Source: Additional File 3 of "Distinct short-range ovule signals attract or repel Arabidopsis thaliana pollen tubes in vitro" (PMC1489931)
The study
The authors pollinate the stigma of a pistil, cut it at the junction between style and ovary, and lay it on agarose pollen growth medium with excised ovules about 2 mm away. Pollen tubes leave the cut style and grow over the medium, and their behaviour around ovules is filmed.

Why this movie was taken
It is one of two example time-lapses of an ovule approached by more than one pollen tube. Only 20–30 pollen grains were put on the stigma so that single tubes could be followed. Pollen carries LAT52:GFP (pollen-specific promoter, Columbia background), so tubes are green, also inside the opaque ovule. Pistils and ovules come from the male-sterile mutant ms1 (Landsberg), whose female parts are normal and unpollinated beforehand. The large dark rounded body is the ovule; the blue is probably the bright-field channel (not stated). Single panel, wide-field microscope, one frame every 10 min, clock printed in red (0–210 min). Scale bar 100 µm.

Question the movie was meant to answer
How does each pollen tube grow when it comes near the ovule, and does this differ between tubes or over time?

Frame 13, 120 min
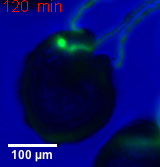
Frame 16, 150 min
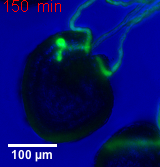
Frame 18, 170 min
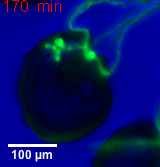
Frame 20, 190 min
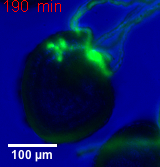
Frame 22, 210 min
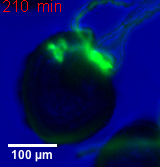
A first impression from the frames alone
First tube's arrested round end gives rise to two narrow arms in sequence. Frames: the tip stops around 60-70 min and swells into a compact LAT52:GFP body. A slender extension toward the ovule interior is faint at 140 min and clear at 150 min. A second arm, pointing toward the outer side of the lobe, is faint at 160 min and clear at 170 min. It seems to leave the first arm below the round body, not the body itself. Both arms have rounded ends. Established: a received tube normally bursts in a synergid and stops growing. Inference: either the tube stalled, stayed alive and branched after about 70 min of arrest, or discharged cytoplasm is moving along two narrow routes between or through ovule cells. Neither is a single clean discharge. Sharper focus at 150 min exaggerates how suddenly the first arm appears.

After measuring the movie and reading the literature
Stalled pollen tube shows two late side arms
In one ovule the first pollen tube stopped and swelled for about 70 minutes, then two narrow green arms appeared one after the other; whether they are new tube branches or spilled tube contents is not settled.

What cannot be tested comes first. A single soluble GFP colour in wide-field shows neither tube membrane, wall, sperm nor synergid, so whether the arms are branches or spilled contents is inference.

What is seen, in one tube: the tip stops at about 60-70 min and swells into a round bright end. Roughly 70 min later two arms appear. The first, pointing into the ovule, is absent at its future tip up to 130 min, faint at 140 and complete at 150 min. The second, pointing outward, is rooted at 160 and full length at 170 min, leaving the first arm beside or below the body. Earlier frames of similar sharpness show no arm, and artificial blur does not hide it. A refocus between 140 and 150 min blurs the exact start of arm 1.

For renewed growth of a living tube: the arms are roughly tube-wide, sequential, and stop after extending. In File 2 a side arm leaves below a stalled tip at 190 min and forms a ring, and the large sudden brightening follows only at 230 min. The main movie has no such step.

Against it: the body dims while the arms brighten, and the arms merge into a crescent after 190 min. Haze rises as arms appear in both movies, modestly, so some leakage is possible. The apparent speed, 1.5-1.7 µm/min, is above the paper's mean inside ovules. The saturated body could hide a step. I put branching at about 60% and discharge at about 33%.

Count: a side arm with the old tip left behind appears in 2 of 4 received tubes (this movie and File 2). File 1 only bends after a swelling, and File 4 has a briefly forked tip that I do not count. A side arm followed by a clear discharge is seen in 1 of 4. I claim nothing about how common this is elsewhere.

The authors drew the fork in Fig. 3f-h as part of the first tube and did not discuss it. They report slowing, meandering and delayed lysis. Overgrowth after arrival is known in reception mutants and in 1.5% of wild-type ovules, and coiling in lorelei ovules. I found no open report of sequential side arms in wild type, but the search was limited. A membrane marker, callose stain and sperm marker at 1 min intervals would decide.

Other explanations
1. Discharged contents moving along or into female cells, about 33%. For: points (a), (b), (d) above; the body lies about 60 µm from the micropyle, a plausible discharge site. Against: two narrow ends staying in place 20-40 min, no abrupt step, and a File 2 arm 30-40 min before its large jump. The File 2 ring could itself be slow filling round a vacuole.
2. Arms present earlier but out of focus, about 4%: contradicted by sharp frames 7-8 and the blur test; an arm 1 growing first in another plane remains possible.
3. Another tube above or below, about 2%: the later tubes are traceable at the ovule surface, no other leads to the arms, and the authors coloured the arms as the first tube.
4. Drift, scaling or splicing, about 1%: drift under 1 px, background green 0-1.

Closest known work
Nearest opened: PMC1489931 (source), which draws the fork in Fig. 3f-h without comment and reports delayed lysis. What is left as new is the timing, the order of the two arms, and the likeness to File 2.
PMC4412406 (opened in passages): overgrowth without rupture in turan/evan ovules, 12-28%, against 1.5% in wild type (n = 1389). Same: growth after arrival. Differs: mutants, fixed stain; no branching in the passages read.
PMC9909283 (opened in passages): wild-type ovules filmed at 1 min, and coiling tubes in lorelei ovules. Differs: coils, in a mutant.
PMC10879309 (opened in passages): synergid calcium until burst, and non-bursting foreign or myb tubes; no tube branching in passages read.
PMC8062503, PMC11169409, PMC3836714, PMC2844068 (keyword passages only): no branching of tubes within ovules found.
From memory, not tested: feronia/sirene papers with coiling or branching tubes.

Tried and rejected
Hidden-by-defocus (rejected for in-plane blur). Shank fading as a mark of discharge (rejected). Body-to-arm transfer as proof of discharge (inconclusive: body saturated and total rising). Abrupt step as a test of discharge (none seen here, but weakened by saturation). The File 2 arm path misses the tip as the ring closes, so only 190-200 min is used.

